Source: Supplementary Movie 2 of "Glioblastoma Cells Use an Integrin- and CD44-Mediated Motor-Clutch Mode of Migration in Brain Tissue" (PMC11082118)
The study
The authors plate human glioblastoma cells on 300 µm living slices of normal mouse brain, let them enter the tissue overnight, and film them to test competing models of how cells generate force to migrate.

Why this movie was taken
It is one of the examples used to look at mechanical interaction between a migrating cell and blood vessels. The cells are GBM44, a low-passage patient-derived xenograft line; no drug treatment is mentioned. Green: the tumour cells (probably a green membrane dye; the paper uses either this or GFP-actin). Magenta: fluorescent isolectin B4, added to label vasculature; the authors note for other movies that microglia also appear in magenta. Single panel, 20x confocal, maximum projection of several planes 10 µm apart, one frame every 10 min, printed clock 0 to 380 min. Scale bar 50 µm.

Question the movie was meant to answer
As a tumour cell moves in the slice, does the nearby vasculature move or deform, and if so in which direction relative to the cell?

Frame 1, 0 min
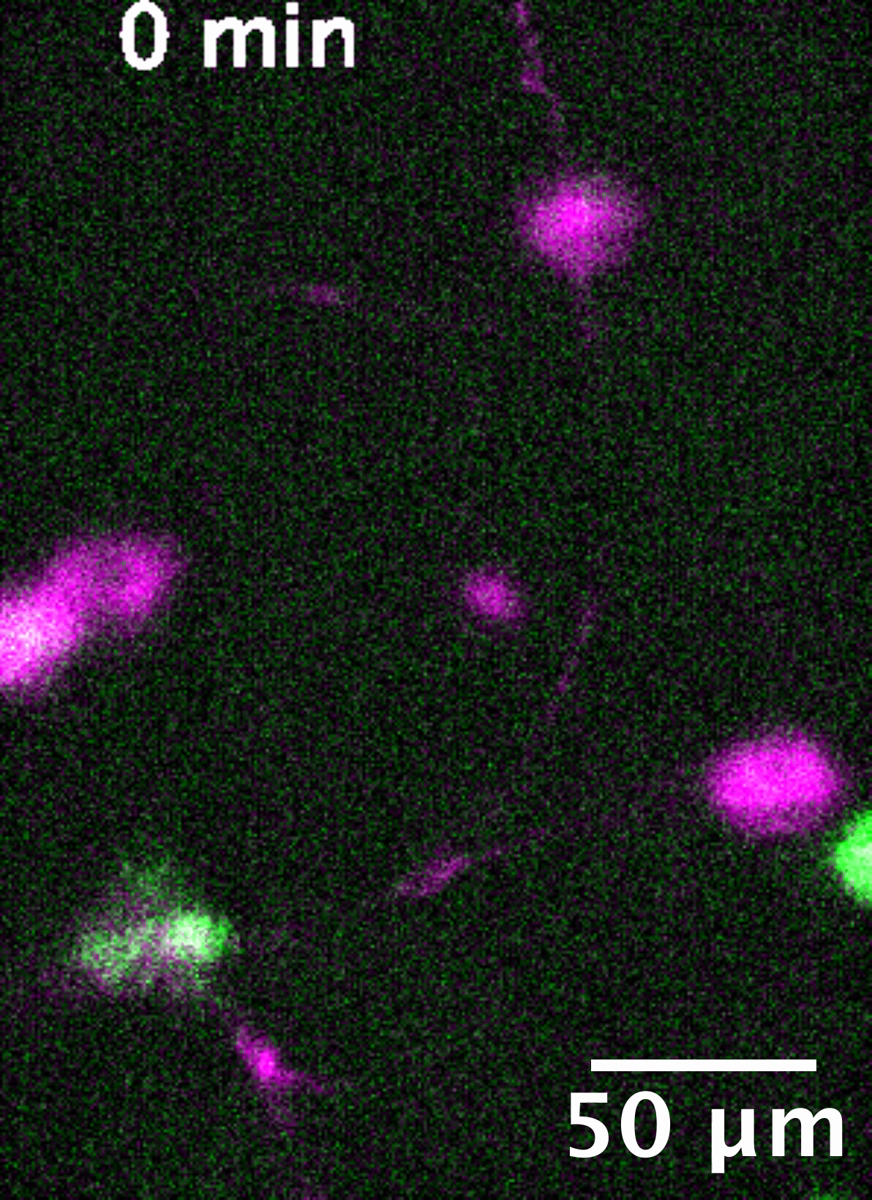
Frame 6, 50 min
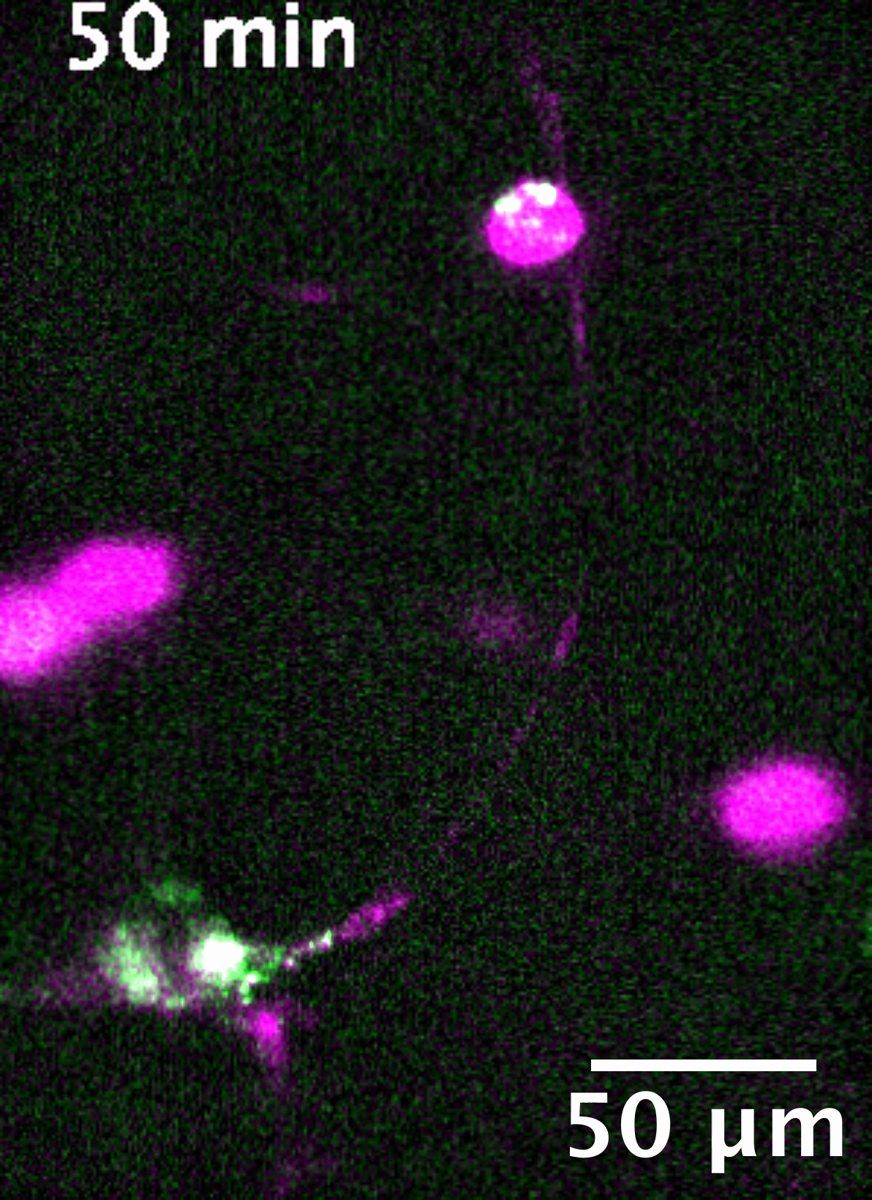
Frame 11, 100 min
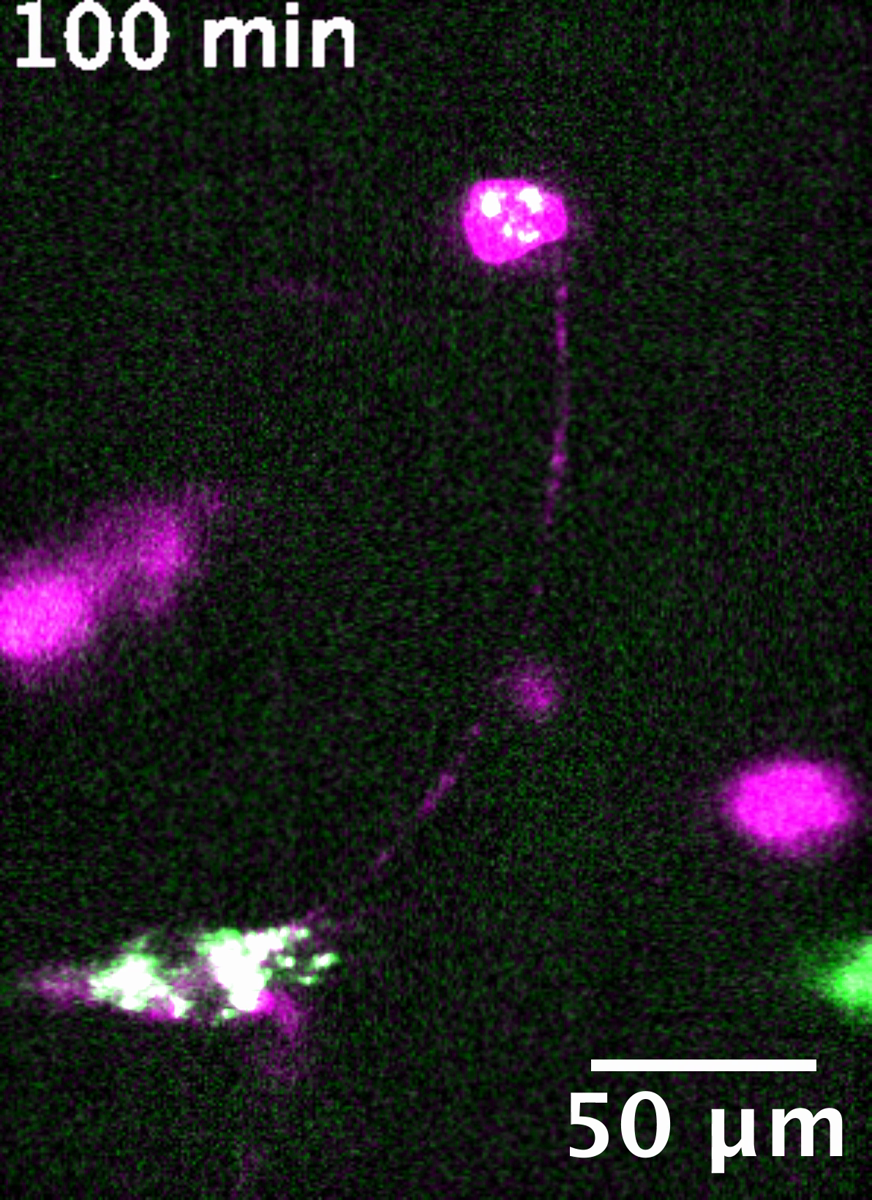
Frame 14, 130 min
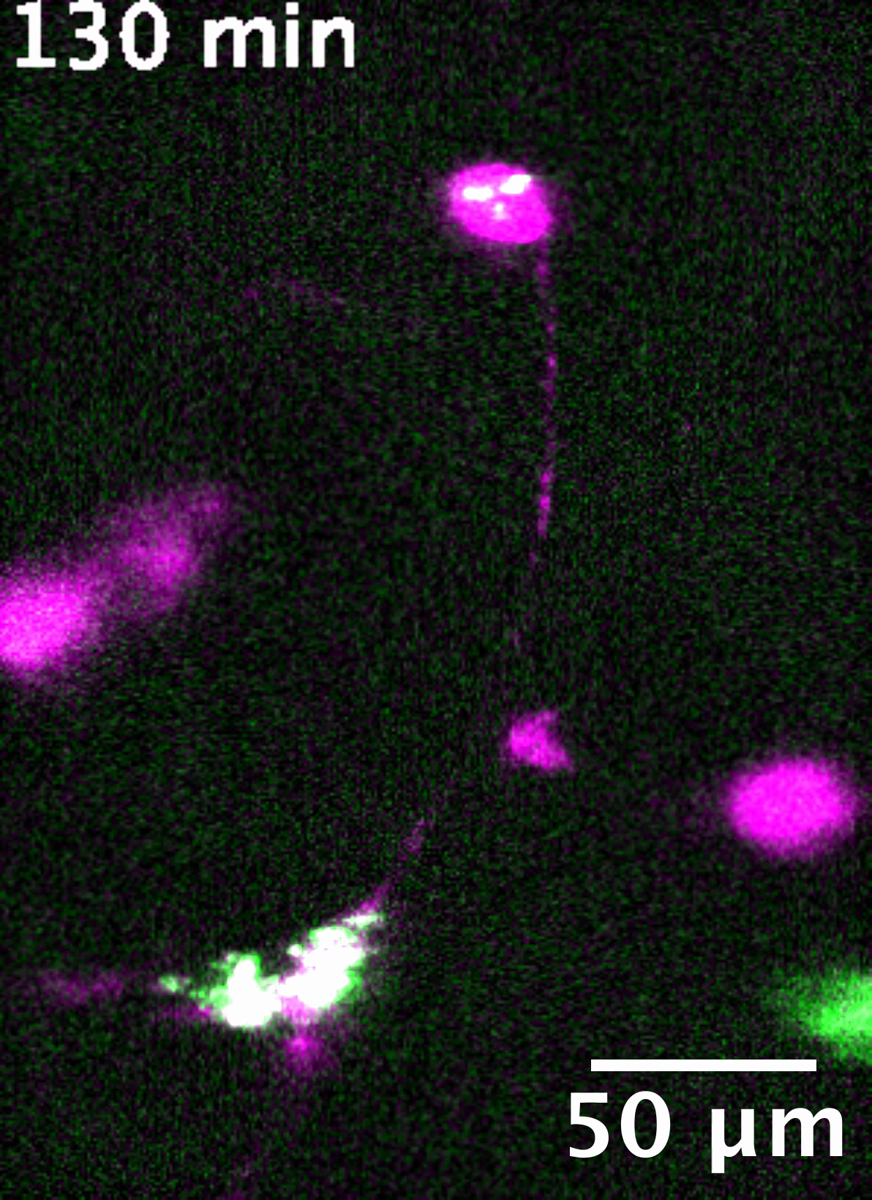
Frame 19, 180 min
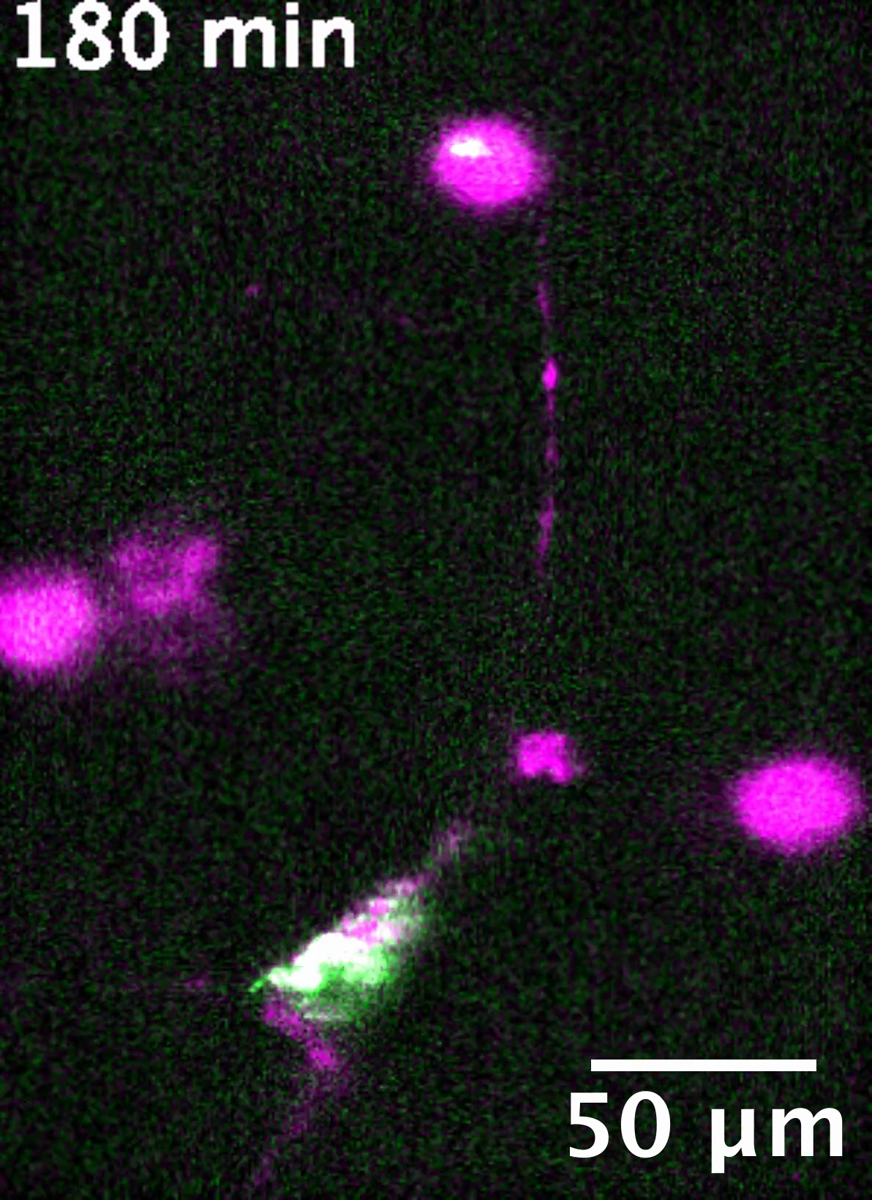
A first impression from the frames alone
The capillary slides lengthwise toward the tumour cell while a neighbouring thin strand stays almost still. Frames show the thick near segment being drawn into an almost stationary cell body. Patches farther along the arc also slide toward the cell, about 25 to 40 µm between 50 and 100 min by the earlier estimate. The faint strand to the left, a few tens of µm from the upper capillary, shifts only a few µm over this time. The notes did not use this thin local reference. Inference: the capillary slides through the tissue like a loose rope, with the pull concentrated along one fibre, rather than dragging a block of tissue with it. This suggests a poorly anchored, cut or regressing vessel, or one whose adhesion to its surroundings has failed. The force would then travel much farther than expected for a vessel embedded in an elastic matrix.

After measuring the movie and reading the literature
Pulled capillary slides; still neighbour proves little
In one movie a brain tumour cell reels in a thin vessel-like strand by about 30 micrometres while another strand nearly 60 micrometres away stays put, but that distant strand would move so little even if the vessel were glued to the tissue that loose sliding is neither shown nor excluded.

The test this claim needs, movement of tissue right beside the capillary at known depth, cannot be run here: background texture is untrackable and depth is lost in the projection. So the loose-rope reading stays untested.

What is seen is real, in one strand of one movie. A tumour cell reels in a thin isolectin-positive strand: the near segment travels 27 µm in an hour, and a bead on the upper part later travels 32 µm at 9 nm/s. The strand to the left shifts -1.0 ± 0.7 µm up to 90 min, then fades.

That strand is a weak reference. Its bright part is 57 µm from the capillary, and the capillary beside it moves appreciably only from about frame 7, so the clean comparison lasts frames 7-10. A rough elastic calculation for a fully bonded strand, with the pull balanced at or behind the cell, predicts shifts of order 1-4 µm there for the whole movement, mostly close to the measuring error. The predicted direction, mostly right and down, is not what is measured, and an unbalanced pull would predict 4.5-9.9 µm. Those points lean toward slip but depend on where the counterforce acts.

A closer object leans the other way. A small isolectin-positive body about 16 µm from the arc moves with it, about 10 µm against 27 µm, as the bonded calculation also gives. It may be a motile cell.

The strand does not move as one piece here. By 50 min the near segment has moved 11.5 µm and the upper tip 1.6 µm. This excludes a rigid rope but not a slack one. The delay is not general: it is present in 1 of 3 movies measured. In Movies 1 and 3 near and far points move together over shorter spans, as either sliding or a bonded long strand would give. In Movie 1 the side branch swings back behind its moving branch point, which favours movement relative to tissue. Movie 3's second vessel may move along with the first, but its track is unsafe. The still-vessel control in Movie 6 failed.

The paper prints this movie as Fig. 1C and 1G and reports pulling at 0-7 nm/s, deformations of 20-40 µm and incomplete snap-back. Liu et al. 2019 reported similar pulling. What is left as new is small: one distant strand that stays still and one far segment that starts late. Cause, anchoring and vessel state are untested.

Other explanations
1. Loosely anchored, cut or regressing vessel sliding through a sheath (about 30%). For: no detectable drag on the left strand; Movie 3 blob and farther point move 20.3 and 21.6 µm by frame 13; Movie 1 branch point, mid and far templates move 25, 23 and 32 µm by frame 8, and the side branch swings back behind the branch point. Against: in this movie the far part starts later, which excludes a rigid one-piece rope from the start (though not a slack one), and the near body moves too. Near-uniform motion over these short spans is also expected for a bonded long strand. No vessel marker was imaged.
2. The strand is a process of a microglial or perivascular cell that moves or retracts itself (about 12%). For: isolectin labels microglia; the strand is thin and beaded. Against: more than 200 µm long, motion toward the tumour cell, which later travels along the line.
3. Tilted vessel or focus change makes the apparent motion (about 5% for the whole motion; likely for some ends that come and go). Against: beads keep form and template r about 0.9. Some early-frame lag of the upper tip could reflect focus.
4. Whole-field drift: excluded as the cause. The left strand moves at most 2.7 µm in frames 2-10 and the right body 5-6 µm, not toward the cell.

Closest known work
Nearest, opened: PMC11082118 (source), same movie and pull, only the leading-edge segment measured. PMC6818150, Liu et al. 2019 (opened): U251 cells pull vessels in slices at 4.2 ± 0.8 nm/s in 6 of 8 cells; same phenomenon, no off-axis reference in the passages read. Left as new: tracking beyond the leading edge, that is, one distant strand that stays still and one far segment that starts late. Not opened, abstracts only: PMC5635002 (sliding and merging of collagen fibres under traction), PMC11717197 (aligned fibres as conduits of force); analogous mechanics in gels, not vessels.

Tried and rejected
Background-texture registration: no signal (r -0.04 to 0.09). Lateral arc tracing: contaminated later by the small body. Linking arc tip (frame 6) to arc spot (frame 9): ambiguous, not used. Movie 3 second vessel: chained template gives about 25 µm with the pulled one, which would go against isolated sliding, but beads fade and reappear on a line shifted only a few µm and the vessels may join, so it is undecided. Movie 1 round bodies drift variously and are poor references. Movie 6 as still-vessel control: 12-19 px shifts against a frame-8 template at r about 0.6, other strand lost; failed. Delay test in Movies 1 and 3: came out against a general delay. Movie 5 was not opened.

